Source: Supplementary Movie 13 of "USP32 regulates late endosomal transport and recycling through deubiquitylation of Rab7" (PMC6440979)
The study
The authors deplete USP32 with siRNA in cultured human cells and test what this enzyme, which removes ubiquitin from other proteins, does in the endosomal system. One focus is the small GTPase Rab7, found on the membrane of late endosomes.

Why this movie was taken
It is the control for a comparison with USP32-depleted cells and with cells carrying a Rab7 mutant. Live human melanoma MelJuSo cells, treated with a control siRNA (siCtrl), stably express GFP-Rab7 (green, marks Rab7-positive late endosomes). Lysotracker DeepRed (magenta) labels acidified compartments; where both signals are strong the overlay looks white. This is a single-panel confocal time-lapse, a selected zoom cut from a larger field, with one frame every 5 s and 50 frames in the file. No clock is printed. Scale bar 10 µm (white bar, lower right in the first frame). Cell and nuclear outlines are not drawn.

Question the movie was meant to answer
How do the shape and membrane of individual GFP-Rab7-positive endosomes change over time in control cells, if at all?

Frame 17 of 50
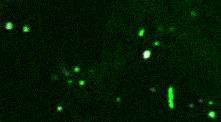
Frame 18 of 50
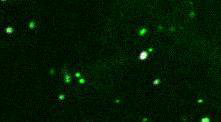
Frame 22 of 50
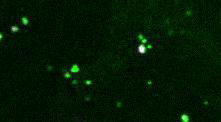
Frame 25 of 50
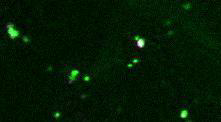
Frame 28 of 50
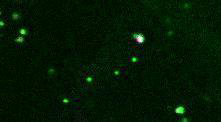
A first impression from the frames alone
Fully elongated Rab7 structures tend to be gone at the next sampled frame. Seen: the straight rod of frame 17 is absent in frame 18, the elongated bright body of frame 26 is absent in frame 27, and the chain of frame 34 is absent in frame 36. In none does an equally bright Rab7 structure appear nearby. The notes treat each loss as a separate focus event. Inference: elongation may be a state that comes just before rapid departure along a track, or fragmentation into carriers too small to see. Counter-examples exist: the tubules of frames 5 and 13 are followed by a compact Rab7-rich body.

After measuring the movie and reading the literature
Stretched Rab7 bodies usually survive the next frame
Two stretched Rab7-coated bodies do vanish between frames, but at least 10 of 13 scored stretched states are still there 5 seconds later, so vanishing is not their usual fate; whether they move away or vanish somewhat more often than round ones cannot be settled with so few bodies.

What cannot be tested comes first. One confocal plane every 5 s cannot tell a body that sinks, leaves or breaks up, and the few free rods here may be one endosome seen repeatedly.

GFP-Rab7 bodies in this control crop change shape within seconds. The first reader named three elongated bodies that are gone at the next sampled frame. Two of three are real: the 3.5 µm rod of frame 17 and the body of frame 26 leave almost no green nearby. The third is a sampling error. The frame-34 chain is still there in frame 35, brighter and compacted; that compact cluster is then lost.

Disappearance is not the usual fate. Of 13 scored elongated, Lysotracker-poor states, 10 keep at least half their green within 4.1 µm in the next frame; of the three others, one is a segmentation change. Other bodies are lost in 4 of 13 cases, a figure also inflated by merging. These states come from about three bodies, so a moderate difference cannot be excluded.

Some counts run against this reading. In a tight 2.35 µm window the most elongated objects lose their green in 3 of 6 cases against 1 of 36 compact ones (p=0.01, uncorrected); at 2.9 µm this is 1 of 5 against 1 of 31, though one looser cut still gives 4 of 9 against 1 of 15. The rods concerned in the tight window are frames 5, 15 and 17. After two of them a Rab7 body lies 2.5-4.6 µm away, so they look displaced rather than destroyed (linkage inferred). Long rods may simply be moving fast. Reversed time matches forward time at 12-16 px but not clearly at wider radii, so random passage through the plane is not proved.

The other movies give no support: 0 of 4 scorable movies shows an excess by local green. A cruder movie-9 test did, but counts separating pairs as losses. Free Lysotracker-poor rods are too rare there for a true replicate, and movie 16 is untestable.

The best explanation, about 70%, is ordinary movement out of crop or plane; the frame-17 rod was 1.9 µm from the border. Fragmentation is disfavoured because no new spots appear, but dim carriers are not excluded.

The source paper uses this movie in Fig. 8a for tubule and bud resolution and does not score disappearance; Fig. 6, Fig. 9 and Supplementary Fig. 7 do not either. The nearest outside paper opened, PMC3091875, links tubule fission to later motility of early endosomes. Nothing new is established.

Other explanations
1. Stretched bodies are moving fast along tracks, so they leave their spot or the field more often (about 20%). For: the long free rods of 5, 15 and 17 all lose their local green in the next frame in a 12 px window; 16 px AR>=2.5 3/6 vs 1/36. Against: probably one body seen repeatedly; 2 of 3 are followed by a body nearby; at 20 px 1/5 vs 1/31; the compact body of frame 4 also shifts (12 px); no microtubule label.
2. Fragmentation into carriers too small to see (about 5%). For: the paper scores tubule fission in controls. Against: no new group of green spots after frames 17, 26 or 35 and local green drops (28 px: 18,453 to 3,177; 12,133 to 5,044 with old neighbours left; 13,109 to 480). Carriers out of plane or below threshold are not excluded.
3. Rab7 release from the membrane (about 3%). For: authors' model includes Rab7 release (Fig. 9). Against: the whole coat would have to go within 5 s. Untestable: these bodies lack a second marker.
4. Focus jump or splice (about 2%): mean signal and neighbours steady.

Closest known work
Nearest, opened: PMC6440979 (source). Same movie and bodies; reports elongation or tubules followed by fission in control cells, not disappearance or a shape-dependent loss rate. PMC3091875 (opened, passages): fission of tubular early endosomes precedes acidification and motility of the residual vacuole in HeLa cells; differs in compartment and in what moves. PMC4021352 (opened, passages): motors move and shape ER-to-Golgi carriers and recalls motor tension aiding endosome scission; not Rab7. PMC9845747 (opened, passages): review of motor-driven endosome motion and tubulation including Rab7 late endosomes. PMC7156633 (abstract only): kinesin-1 and early-endosome tubule scission. Left as new: nothing established; only an untested hint that the longest free rods shift furthest.

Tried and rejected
Could not be run: fate in depth, sub-second linking, microtubule direction, a matched wild-type replicate of free LT-poor rods.
Movie 9 nearest-object test: 108/466 vs 76/507, p=0.001, LT-poor 18/50 vs 10/60, p=0.028. Splitting pairs count as lost there; with local green around dominant bodies it is 1/74 vs 3/139 below 50% but 1/74 vs 0/139 below 30%, and 2/116 vs 0/139 for AR>=1.5 (R=28); R=20: 1/189 vs 5/288.
Movie 10: 0/171 vs 0/114. Movie 14: 0/20 vs 0/4. Movie 15: 0/31 vs 6/56 below 50% (p=0.085), opposite direction.
Movie 16: nearest-object 15/15 vs 4/5 lost, against my reading on its face; only 4 isolated bodies can be scored by local green (below 50%: 1/3 vs 1/1) and total green falls about threefold, so it is untestable; its long tubule persists.
Earlier reversed-time argument narrowed: it holds at 12 px (elongated 6/36 forward, 4/36 reverse) and 16 px (4/34, 3/34) for AR>=1.7, but not clearly at 20-24 px.
Main movie as a same-scale crop of movie 9: best correlation 0.35, no match.

